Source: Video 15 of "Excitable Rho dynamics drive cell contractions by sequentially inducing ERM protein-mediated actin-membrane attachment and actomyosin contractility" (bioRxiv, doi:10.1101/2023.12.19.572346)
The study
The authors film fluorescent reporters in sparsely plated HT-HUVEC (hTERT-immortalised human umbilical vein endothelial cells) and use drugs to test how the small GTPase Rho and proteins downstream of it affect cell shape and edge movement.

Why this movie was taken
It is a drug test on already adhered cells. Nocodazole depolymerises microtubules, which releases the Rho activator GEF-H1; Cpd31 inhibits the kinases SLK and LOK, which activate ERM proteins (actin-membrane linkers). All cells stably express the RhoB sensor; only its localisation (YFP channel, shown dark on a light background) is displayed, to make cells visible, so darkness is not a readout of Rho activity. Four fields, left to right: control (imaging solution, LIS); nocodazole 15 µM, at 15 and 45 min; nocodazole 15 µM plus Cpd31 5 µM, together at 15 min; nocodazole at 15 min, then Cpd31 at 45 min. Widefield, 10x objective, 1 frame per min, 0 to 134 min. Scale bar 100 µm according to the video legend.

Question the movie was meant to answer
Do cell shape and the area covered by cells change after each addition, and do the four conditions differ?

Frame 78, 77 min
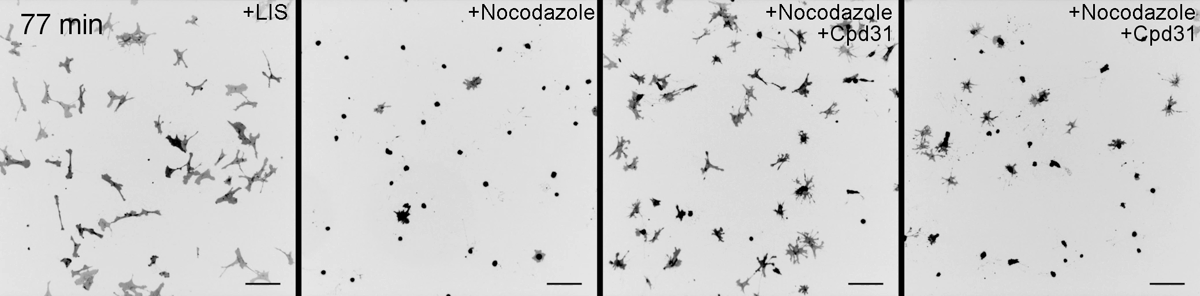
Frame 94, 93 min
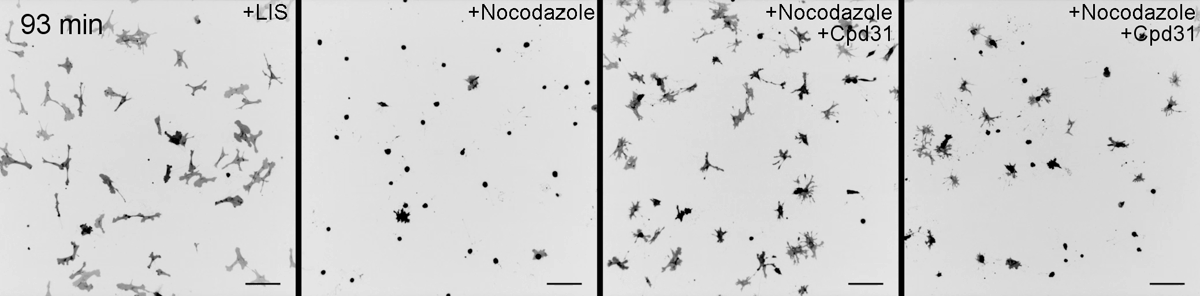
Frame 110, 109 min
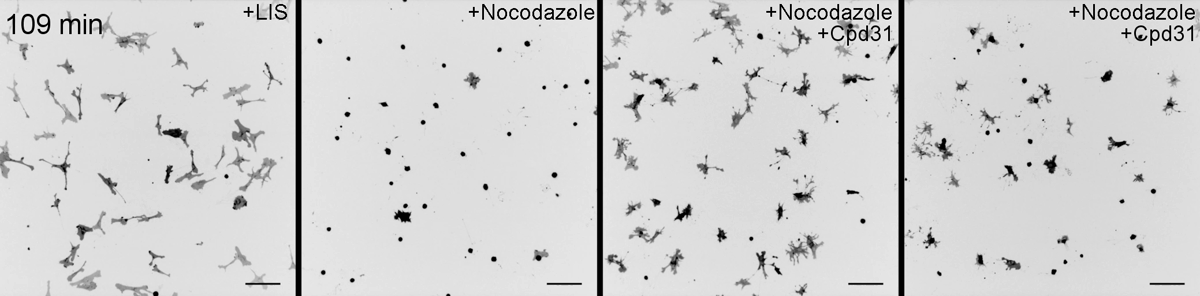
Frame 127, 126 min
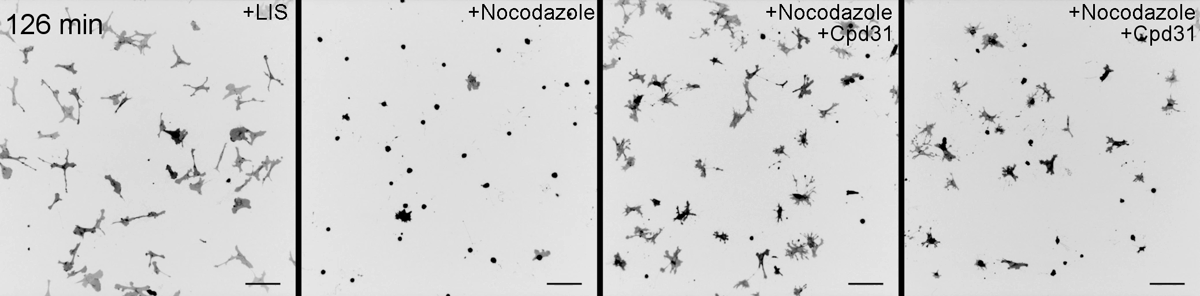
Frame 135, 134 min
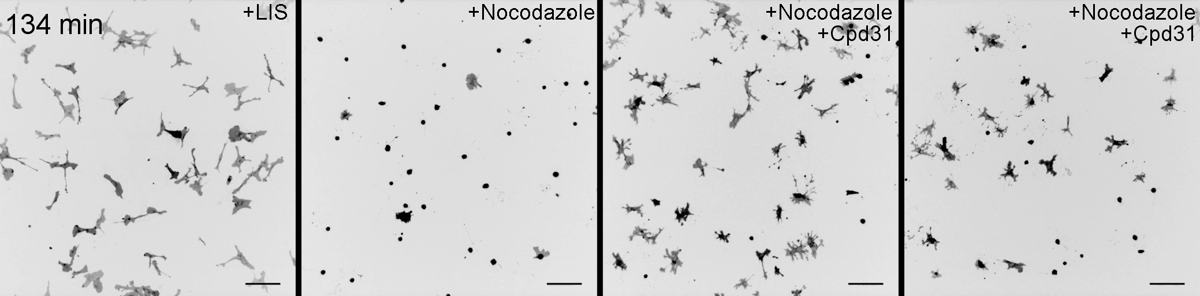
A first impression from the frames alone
Late failures under both drugs strike narrow, two-ended cells in one neighbourhood, one after another. Seen: cells linked by thin bridges up to about frame 66 lose these links. One then becomes a spindle and is a ball by frame 104. The spindle-like end of a nearby trio holds on by one tail, then snaps in between frames 112 and 115. A third narrow dark cell becomes compact between about frames 127 and 131. Multi-armed stars nearby survive. The notes mention only isolated late roundings. Inference: with Cpd31 present, survival may depend on the number of independent anchors, and loss of a neighbour's link may leave a cell bipolar and vulnerable, which would be a mechanical cascade. Chance clustering is possible with so few events.

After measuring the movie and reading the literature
Late collapses hit small spindles; no cascade seen
In one filmed field under two drugs, all four cells that collapsed late were among nine thin two-ended ones, but small size could explain this as well as shape, and there was no sign of a chain reaction between neighbours.

Nocodazole releases a Rho activator and cells contract; Cpd31 blocks the kinases that let Rho couple actin to the membrane, and most cells then stay spread. The reader noticed that a few cells under both drugs fail late, that these are narrow and two-ended, and that they fail one after another in one neighbourhood. The late failures are real, the shape link is suggestive, and the neighbourhood is not supported.

The three named cells behave as described. One loses its tethers by about frame 78, stays a spindle and rounds near frames 99-104. The right end of a trio holds by a tail and snaps at 111-114. A third becomes compact between 127 and 131, at the picture's edge. Drift cannot explain them.

The reader missed a fourth failure in the opposite corner at frames 105-109, and an earlier one in a cell that was a spindle before any drug. With these, the events are no more clustered than random cells (p=0.66), and the trio was never seen linked to the others. In the two fields with many roundings, neighbours do not share rounding times; the test would catch a regular wave but could miss a noisy one.

By eye, four of nine two-ended cells rounded after frame 84 and none of about 36 others (p=0.0008). Three results weigh against reading this as an effect of shape. The score was unblinded, and an automated one did not reproduce it, having lost three of the four cells. The failing cells are small, and among small cells the difference is not significant (3 of 6 against 0 of 4). Under nocodazole alone, elongated cells rounded later. One isolated spindle also lasted 75 minutes, and an earlier rounding began from a multi-tailed star.

The likeliest account is ordinary: Rho stays high with both drugs (Suppl. Fig. 5c), contraction is weakened but not abolished, and small, weakly held cells let go one by one. That anchors or tension decide this is inferred; nothing here measures adhesion. The nearest paper opened, on HeLa detachment, already links partial adhesion loss to rounding through the same kinases. The source paper plots the residual blebbing fraction, about 0.1, and reports elongation and fragments, but the passages read do not ask which cells fail.

What remains is a weak lead from one field: arm number or size may set the risk of late collapse. The authors' 14 fields, scored blind and matched for size, could settle it.

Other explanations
1. Mechanical cascade between neighbours (about 5%). For: A and C shared tethers and both became spindles after these parted (1 linked pair). Against: C rounds about 28 frames after A; B was not seen linked to either; D and E are remote; no clustering. In the two fields with many roundings, nearest neighbours do not share rounding times (p=0.67 and 0.53); the same test detects synthetic waves in 100/99% at 3-min noise and 78/79% at 6 min, but only 45% at 10 min, so a noisy cascade is not excluded.
2. Two-endedness itself, through few independent anchors, sets the risk (about 15%). For: 4/9 vs 0/36. Against: size-matched result, automated score and nocodazole-alone field. E, a spindle before the drug, is the only case where shape clearly precedes drug-induced collapse.
3. Mitotic rounding, death or spontaneous compaction (about 15%). For: in the control field 1 of 30 tracked cells, small and compact, also became round near frame 84; no DNA or death marker. Against: balls in the drug field are small and follow progressive arm loss.
4. Artefact of drift, focus or edge: rejected for A, B, D, E; possible for the final state of C.

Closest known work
Nearest, opened: PMC10165398 (passages read): in HeLa detached by Accutase, partial adhesion loss triggers ROCK and ERM activity and further loss, with proposed positive feedback; ERM inhibition or LOK/SLK knock-down impairs rounding. Same: adhesion loss leading to rounding, same kinases. Differs: enzyme-driven, no arm count in the passages read. Left as new: only that, in one field with the kinases inhibited, the 4 late failures all came from 9 small or narrow two-ended cells.
PMC4157833 (passages read): force-dependent bond breakage sets rounding speed on trypsin; cites nocodazole as speeding de-adhesion. Differs: fibroblasts, trypsin, seconds.
PMC7265309 (passages read): nocodazole makes multi-protrusion dendritic cells lose coherence, while cells in linear channels stay coherent. Shape dependence, different outcome.
PMC11378911 (passages read): published version of the source.
PMC7339229 (abstract only): microtubule drugs cause endothelial blebbing through GEF-H1/Rho/ROCK and FAK.
One search for collapse or tension passing between linked cells found nothing close.

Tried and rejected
Automated survival by aspect ratio and skeleton ends: does not support the association. Size matching: association not significant below 60 or 75 px, with few cells; the areas come from a check, with merged clumps left out. Relabelling of ambiguous cells: hand count stays p<=0.023. Neighbour timing test in fields 2 and 4: negative, positive control passes at low noise only. Clustering: negative, also when E and (759,36) are added. Control-field hit checked by eye: a small compact cell becomes round. Drift and repeats: none. Other movies: unsuitable.

